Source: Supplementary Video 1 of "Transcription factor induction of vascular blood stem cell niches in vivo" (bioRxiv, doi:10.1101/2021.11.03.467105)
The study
The authors examine which transcription factors control gene expression in the endothelial cells (ECs) of the caudal hematopoietic tissue (CHT), a venous plexus in the tail that serves as a temporary niche for blood stem cells. They overexpress candidate factors in zebrafish embryos and examine vascular reporters.

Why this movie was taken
To follow reporter-positive cells over time in live embryos injected at the one-cell stage with control DNA (left) or plasmids driving ETV2, SOX7 and Nr2f2 from the ubiquitous ubi promoter (right). Four different embryos are shown in grayscale: top, mrc1a 125bp:GFP, a reporter driven by a short enhancer normally active in CHT ECs; bottom, kdrl:mCherry, a pan-endothelial marker. Top and bottom are therefore not the same animals. Open arrowheads mark the endogenous CHT; red arrows are the authors' marks on regions of interest. Spinning-disk time-lapse from 22 h post fertilization, one frame per 45 min for 20 h. Scale bar 300 µm. No clock is printed.

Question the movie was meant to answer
Where and when do reporter-positive cells appear in control and injected embryos, and how do they relate to the CHT vasculature?

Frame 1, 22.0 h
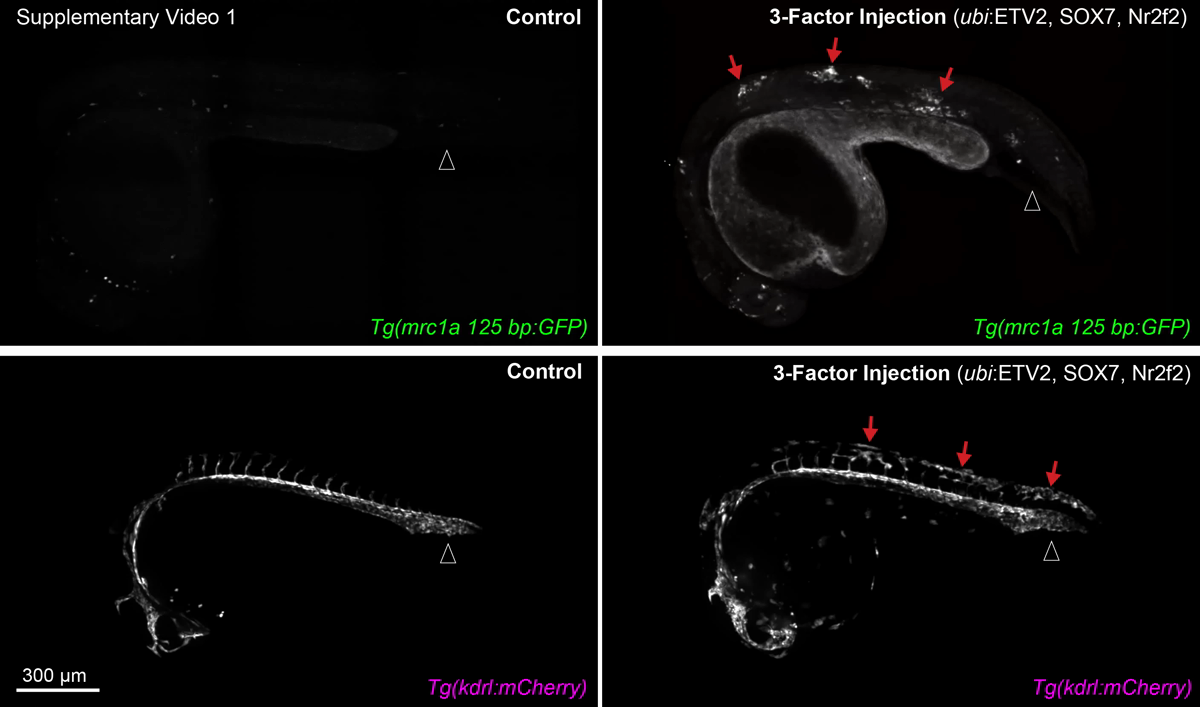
The zebrafish tail is building the venous plexus that will become the CHT, where blood stem cells born in the dorsal aorta later lodge and expand. Its ECs should eventually switch on the mrc1a enhancer, while kdrl:mCherry marks ECs of all vessels. ETV2 can impose endothelial fate, SOX7 is an endothelial SoxF factor, and Nr2f2 promotes venous identity. Driving all three ubiquitously tests whether they suffice to activate the niche program outside its normal place; plasmid inheritance is typically mosaic, so patchy responses are expected.

At 22 h, the control has a kdrl-positive axial vascular cord, intersegmental sprouts and a broadening caudal plexus, yet its mrc1a sibling shows almost no GFP at the CHT, only scattered specks there and along the trunk, with about ten more over the head and front of the yolk. The caudal ECs are therefore present before the enhancer is detectably active. In injected embryos, mrc1a:GFP-positive clusters already occupy the trunk, with a smaller one in the tail behind the yolk extension, while the ventral CHT is still nearly dark. Because the control also has GFP-positive head cells, those in the injected head need not be ectopic; the trunk clusters are the clear difference. The kdrl embryo likewise carries extra cells along the dorsal trunk and tail and over the yolk, beside a largely normal axial vasculature. Ectopic activation thus precedes the endogenous program, though separate animals cannot show that the same cells express both reporters. The diffuse signal on the injected yolk far exceeds the control's, so it is probably yolk-layer expression, unless the displays are scaled differently.

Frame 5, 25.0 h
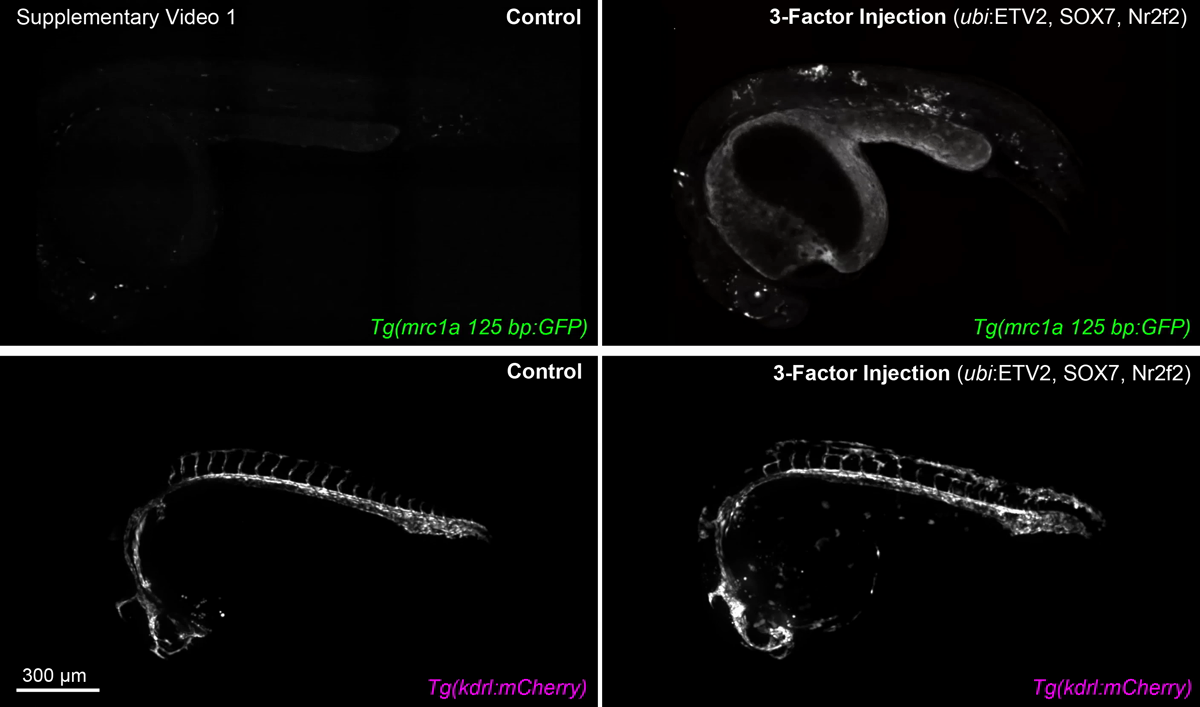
In the kdrl:mCherry embryos, the normal vasculature keeps sprouting while the ectopic cells begin to behave like endothelium. Control intersegmental vessels lengthen toward the dorsal roof in a head-to-tail gradient, and the anterior tips begin to spread sideways, probably to form the dorsal longitudinal vessel. In the injected sibling, the extra dorsal cells become more elongated and continuous, especially along the tail, where they draw into a cord parallel to the CHT. Intersegmental sprouts extend up toward them. Adhesion between converted cells and local angiogenic cues could explain this, but connection or a lumen cannot be judged. Cells over the yolk remain isolated, perhaps because they are too sparse to assemble.

The mrc1a:GFP clusters already differ in stability: the headmost trunk cluster loses more than half its signal, whereas the dorsal clusters behind it and the group above the yolk extension hold or brighten slightly. Loss of plasmid, silencing or cell loss could explain the first; the others argue against a brief burst of enhancer activity. A few cells at the back of the head switch on brightly. A few more GFP-positive cells now mark the ventral tail in both control and injected embryos; in the control this may be the first endogenous CHT activation, although no plexus pattern is visible yet.

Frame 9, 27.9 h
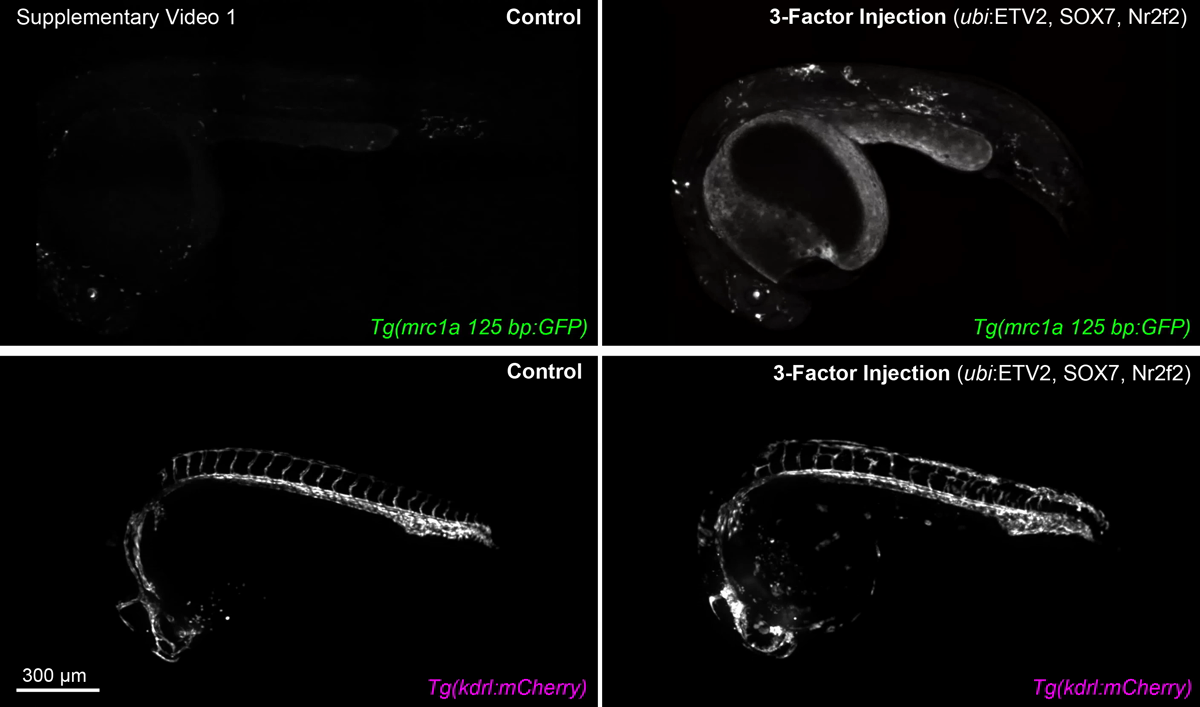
The control CHT is now switching on its niche-associated enhancer. The scattered mrc1a:GFP cells seen behind the yolk extension at 25 h have increased into a compact patch of short, elongated cells along the ventral tail, supporting the earlier reading of endogenous activation. The kdrl sibling had a plexus here by 22 h, so the enhancer probably responds to later venous maturation or local signals, although GFP also needs time to accumulate. GFP-positive caudal cells also become more elongated and partly linked in the injected embryo, where endogenous and ectopic activity could overlap. Its dorsal trunk clusters persist without assembling into an obvious plexus.

Control intersegmental vessels lengthen progressively toward the tail, while anterior tips now form a nearly continuous dorsal line, consistent with dorsal longitudinal vessel assembly. In the injected kdrl embryo, dorsal cells draw into thinner, more continuous strands that approach the caudal vessels at the tail tip, and some neighbouring sprouts look irregular. Adhesion or local guidance may organize them; perfusion remains untested.

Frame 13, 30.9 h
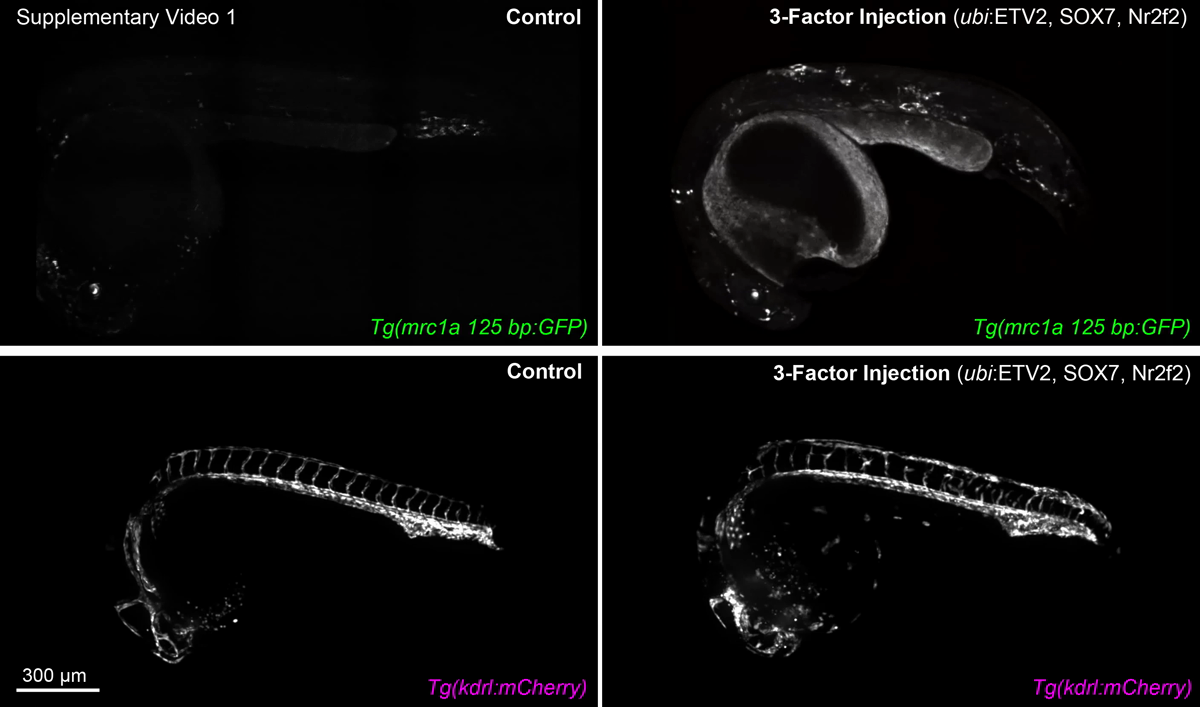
The control CHT is consolidating its niche-associated program. mrc1a:GFP rises steadily in the ventral tail, and the positive cells now form a denser, more connected band, with a short dim gap still separating its bright part from the yolk extension. More ECs are probably crossing the detection threshold while those already active accumulate stable GFP. The band stays confined to the CHT although kdrl-positive vessels run the whole trunk, so endothelial identity alone does not switch this enhancer on.

In the injected embryo, the ectopic cells are changing shape. The brightest dorsal clump draws out along the dorsal margin into thin strands around a dark slit, and the group above the yolk extension opens into a ring, while the headmost cluster has almost vanished. Converted cells taking on an elongated endothelial form could do this; in other zebrafish, Etv2 turns fast muscle fibres into spindle-shaped and then thin, networked ECs (PMC3708712), but the cell of origin is not marked here, and a ring is not proof of a lumen. Caudal GFP cells brighten and stay linked in a lengthening ventral row, and a second, beaded row becomes clear along the dorsal tail margin, where the kdrl sibling has its ectopic cord.

Control tail sprouts continue to lengthen. In the injected kdrl sibling, most sprouts now reach the dorsal cord, and cross-bridges between trunk intersegmental vessels persist. Ectopic ECs may be incorporating there, or normal sprouts may be misguided. Cells over the yolk shift but remain separate.

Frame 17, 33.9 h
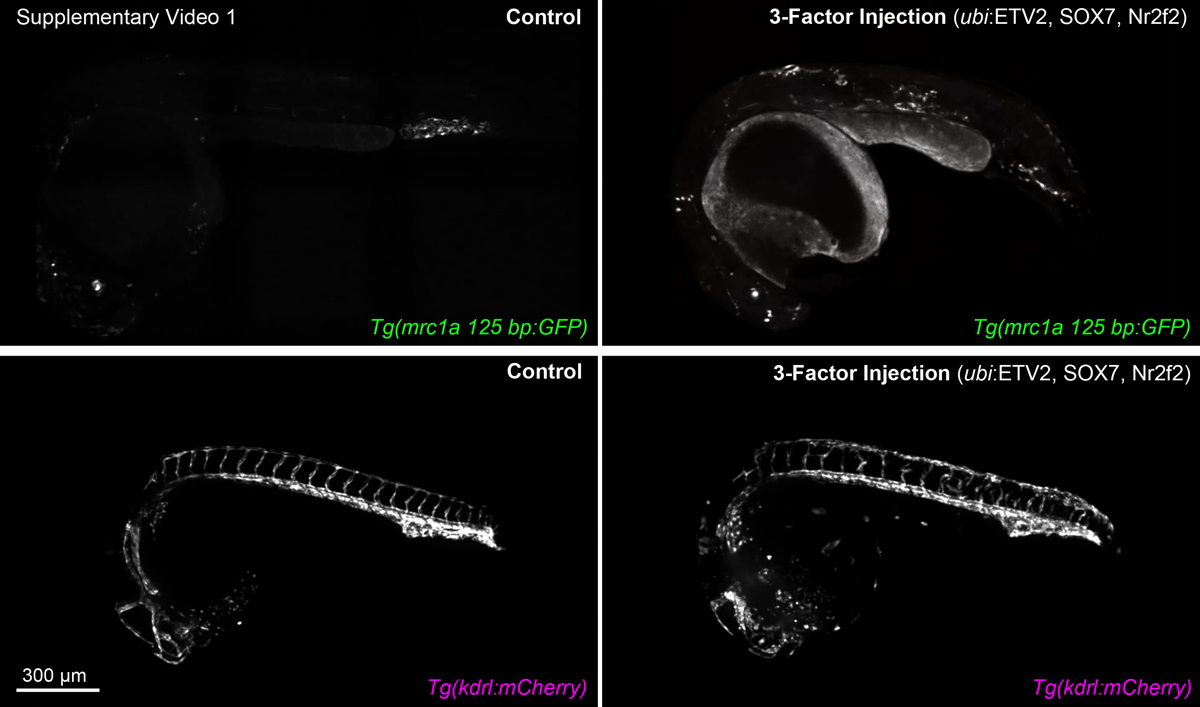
The control CHT is moving from scattered activation to a shared tissue state. mrc1a:GFP keeps rising, and the positive cells now form a nearly continuous, mesh-like band whose front end has filled in up to the yolk extension, where it stops sharply. As the band brightens without spreading along the trunk, a local venous or niche input probably restricts the enhancer.

In the injected embryo, the surviving trunk clusters diverge without forming such a mesh, so enhancer activity alone does not build plexus architecture. The elongated dorsal cells stay bright as thin strands around a slit, and the ring above the yolk extension is still open, whereas the clump between them shrinks and breaks into specks. Caudal GFP cells keep brightening and merge into longer pieces of ventral row, still sparser than the control band, perhaps because endogenous CHT maturation lags. The beaded row along the dorsal tail margin also strengthens.

The injected kdrl sibling retains its trunk bridges and a looped vessel between neighbouring sprouts, so these are lasting patterning defects rather than passing contacts. Large isolated cells remain over the yolk, but the control also has small kdrl-positive spots near the head, so those on the injected anterior yolk need not be ectopic.

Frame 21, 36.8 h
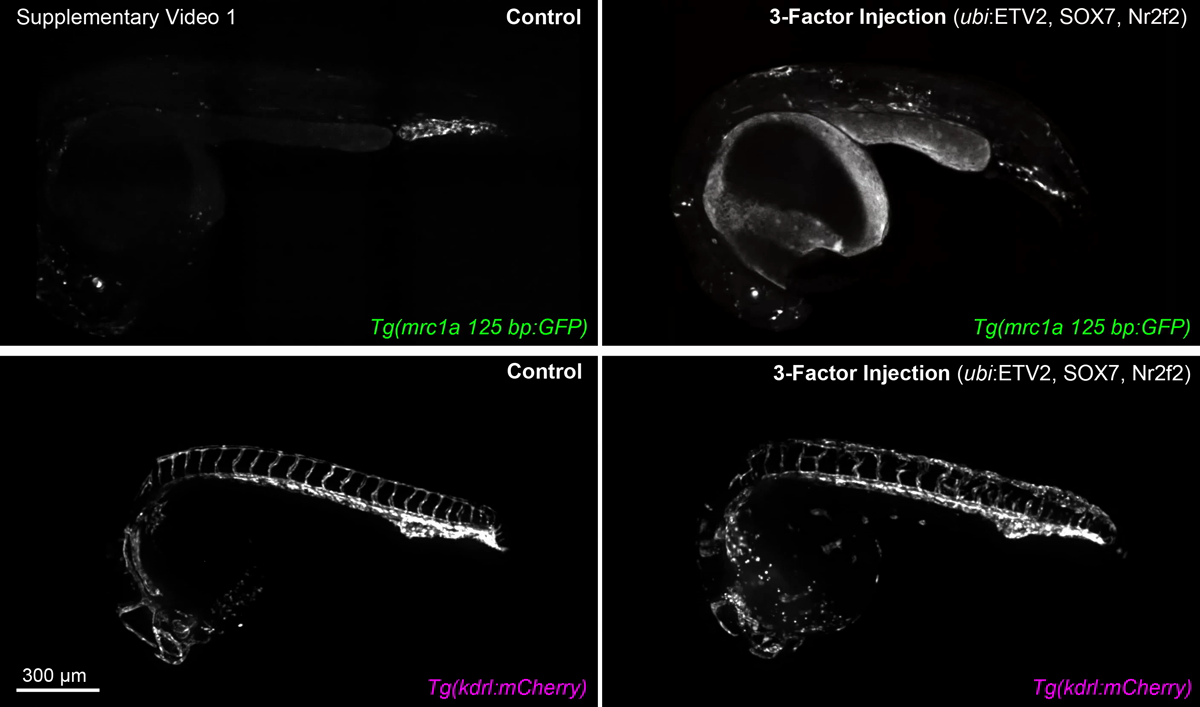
The CHT endothelium is elongating into a longer venous network while holding its enhancer state. In the control, the mrc1a:GFP mesh gradually extends and tapers toward the tail tip but still ends abruptly at the yolk extension. Tail growth, cell elongation and newly detectable ECs could all contribute. In the injected embryo, caudal GFP cells become brighter and more linked, forming strands along the tail axis rather than the control's mesh. This strengthens the case for endogenous CHT maturation there, possibly delayed or mixed with ectopic activity.

Ectopic activity elsewhere depends on the cells. The elongated dorsal strands stretch further along the trunk and keep most of their signal, and the dorsal tail row grows stronger, while the ring above the yolk extension flattens and, like the remaining compact clump, dims. Sustained activation still does not yield a plexus. In the injected kdrl sibling, the bridges and loop persist, and fine kdrl-positive processes now extend from the CHT tip toward the end of the dorsal strand, though a join is not resolved. Small rounded kdrl-positive cells grouped near the head spread onto the anterior yolk; they could be common cardinal vein ECs, converted cells or early blood cells, and kdrl alone cannot distinguish these.

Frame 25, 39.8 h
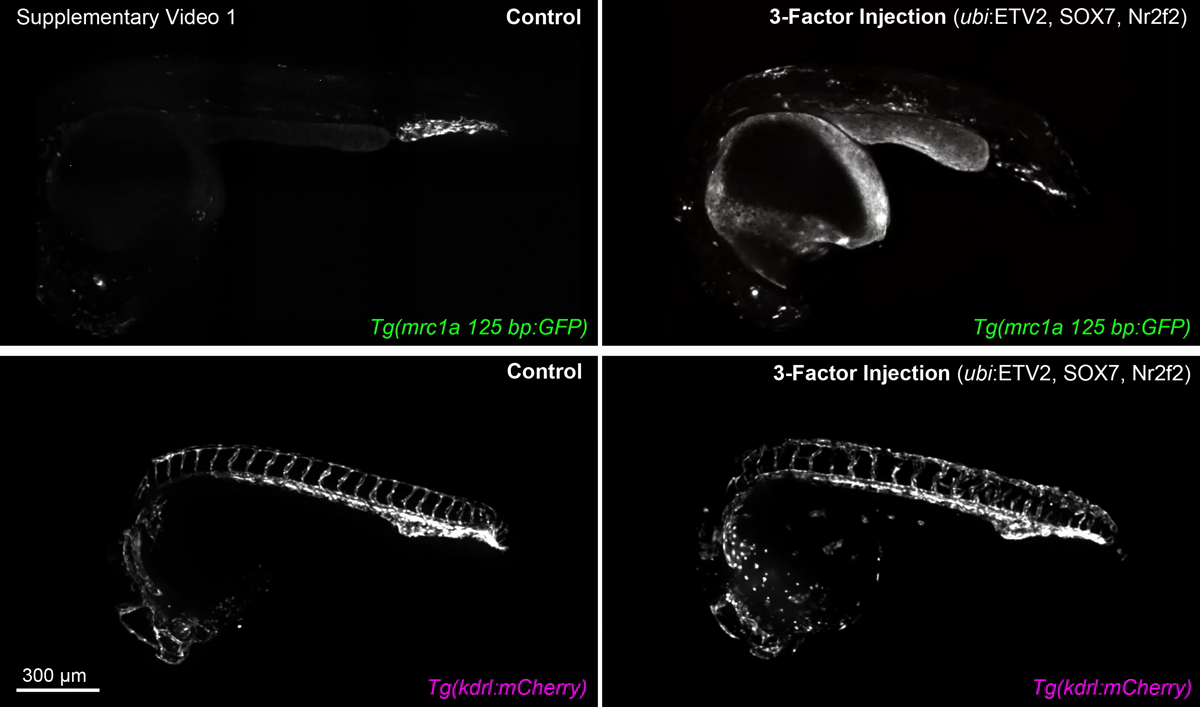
The control CHT endothelium is still strengthening its niche-associated state: mrc1a:GFP fills in the ventral-tail mesh and its tapered end while stopping at the same anterior boundary. Two short GFP-positive projections now rise from its dorsal edge, perhaps ECs entering the roots of intersegmental vessels. The kdrl-positive plexus keeps its outline while fine sprouts fan out from its tail end, so this phase combines reporter accumulation in the existing network with modest new growth at the tip.

In the injected embryo, the caudal GFP strands keep their length and pattern and remain bright; a slight dimming at 39.8 h affects the trunk cells too and probably comes from imaging. The elongated dorsal strands persist, but the group above the yolk extension continues to dim and break up. The bright cells at the back of the head thin to a pair that stays bright, so some ectopic cells keep the reporter for many hours.

The injected kdrl sibling keeps its trunk bridges, and one mid-trunk intersegmental vessel remains blunt-ended, as if its growth toward the dorsal line had stalled. Rounded kdrl-positive cells stay bright near the head, while the finer spots over the yolk thin out in both injected and control embryos. That shared decline fits normal early blood or cardinal vein cells for the finer spots; the larger rounded cells are more prominent in the injected embryo, so an injection effect on them remains possible.

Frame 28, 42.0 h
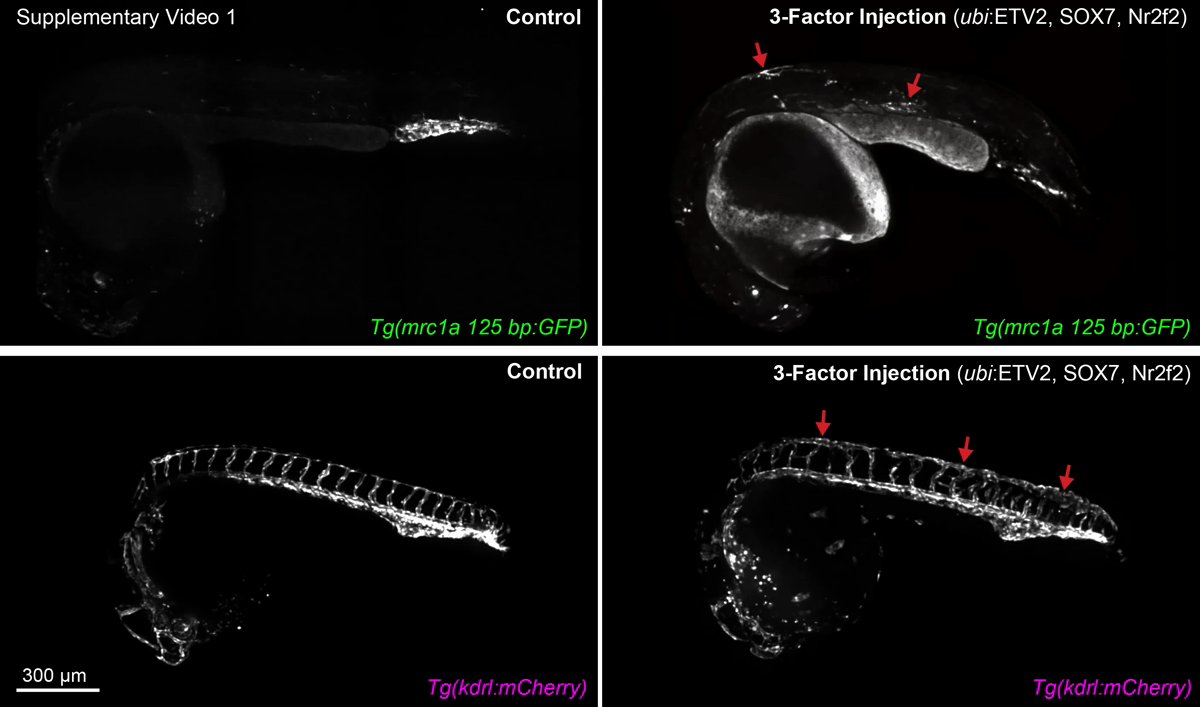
By 42 h the control CHT endothelium has consolidated its niche-associated state. mrc1a:GFP brightens further, by about a quarter since 39.8 h, in a dense mesh that keeps the same boundary at the yolk extension, within a kdrl-positive plexus whose outline hardly changes.

In the injected embryo, enhancer activity persists far from the CHT but in fewer cells. The authors' arrows mark the thin, elongated strands on the dorsal trunk, which began as a compact clump, and the remains of the group above the yolk extension, now dimmer and reduced mainly to its lower row. Neither forms a mesh. The caudal cells hold the bright strand pattern they have kept since about 37 h, so this part of the tail is stable and still less dense than the control CHT. The yolk surface has brightened several-fold at its ventral edge since 22 h, far more than the control yolk, which probably reflects expression in the yolk layer rather than endothelium.

In the injected kdrl sibling, the arrows mark ectopic dorsal cells running beside or within the dorsal vessel line, which looks less beaded, perhaps as cells flatten and integrate; trunk bridges remain. Rounded yolk cells become sparser centrally and more crowded toward the head, suggesting mobile or weakly attached cells, whose identity stays unresolved. Overall, the factors probably suffice to activate both reporters ectopically, but in these embryos they do not build a niche-like plexus by 42 h.

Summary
Endothelial fate, vascular assembly and niche-associated enhancer activity are separable here. At 22 h the control already has a kdrl-positive caudal plexus, but the mrc1a enhancer is almost silent there. GFP-positive cells form a patch in the ventral tail by 27.9 h and a mesh by 33.9 h, which lengthens by 36.8 h and keeps brightening to 42 h. Local venous or niche inputs probably confine this activity behind the yolk extension.

In injected embryos, ectopic mrc1a:GFP clusters occupy the trunk from 22 h, before endogenous activation, and their fates diverge. The headmost is nearly gone by 30.9 h. A bright dorsal clump draws out by 30.9 h into thin strands around a slit and stays GFP-positive to 42 h. A group above the yolk extension opens into a ring, then breaks up and fades after about 34 h, as does a smaller dorsal clump. Caudal GFP rises steadily and settles into bright strands by about 37 h, less dense than the control mesh, and a beaded row strengthens along the dorsal tail margin. In the kdrl sibling, scattered dorsal cells draw into elongated strands by 27.9 h and later lie along or within the dorsal vessel line, while other cells remain isolated over the yolk.

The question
The movie answers the question partly. Where and when is clear: control mrc1a:GFP appears mainly in the CHT from about 25–28 h and strengthens to 42 h, whereas injected embryos show it in the trunk at 22 h, well outside the CHT (22.0, 27.9, 33.9 and 42.0 h). Those trunk cells are in place before CHT GFP appears and are not seen arriving from it, so they probably arise independently of it. Both embryos also have GFP-positive head cells, so head signal alone is not evidence of induction. Extra kdrl-positive cells line the dorsal trunk and tail and dot the yolk; dorsal strands approach the caudal vessels at the tail tip by 27.9 h, and fine processes from the CHT tip extend toward them by 36.8 h. Whether they connect or carry flow is unresolved. With one embryo per condition and reporters in different animals, the movie cannot show co-expression, the frequency of the response or which factors are required.

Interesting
First, the plexus precedes detectable mrc1a:GFP by several hours, suggesting that enhancer activation requires venous maturation or a local signal. In other embryos, caudal sprouting begins with circulation after 24 h and perfusion increases from 30 h (PMC6026200), so flow is one candidate. I am confident of the order across these animals, less of the delay, because GFP must mature. Dual-reporter imaging with nascent GFP transcript detection, with and without blood flow, would test this.

Second, ectopic kdrl-positive cells align dorsally while trunk intersegmental vessels carry cross-bridges. Converted cells may join or misguide normal sprouts. Elsewhere, Etv2 converts fast muscle into ECs that join existing vessels (PMC3708712), which makes somite muscle a plausible source here. The pattern is clear in this embryo, but its cause is uncertain; lineage-tagged plasmids, angiography and transplantation into unlabelled hosts could separate these possibilities.

Third, ectopic cells that elongate along the dorsal margin keep their GFP, while clusters that stay compact or fragment lose it, and CHT GFP strengthens throughout. Joining an endothelial structure may stabilize the program, or only cells with continued factor expression may both elongate and stay positive. Confidence is low to moderate, with about four clusters in one embryo and plasmid dilution, cell death or focus as alternatives. Tracking cells with a factor-linked fluorophore and a death reporter, or transplanting them into the CHT, would help.

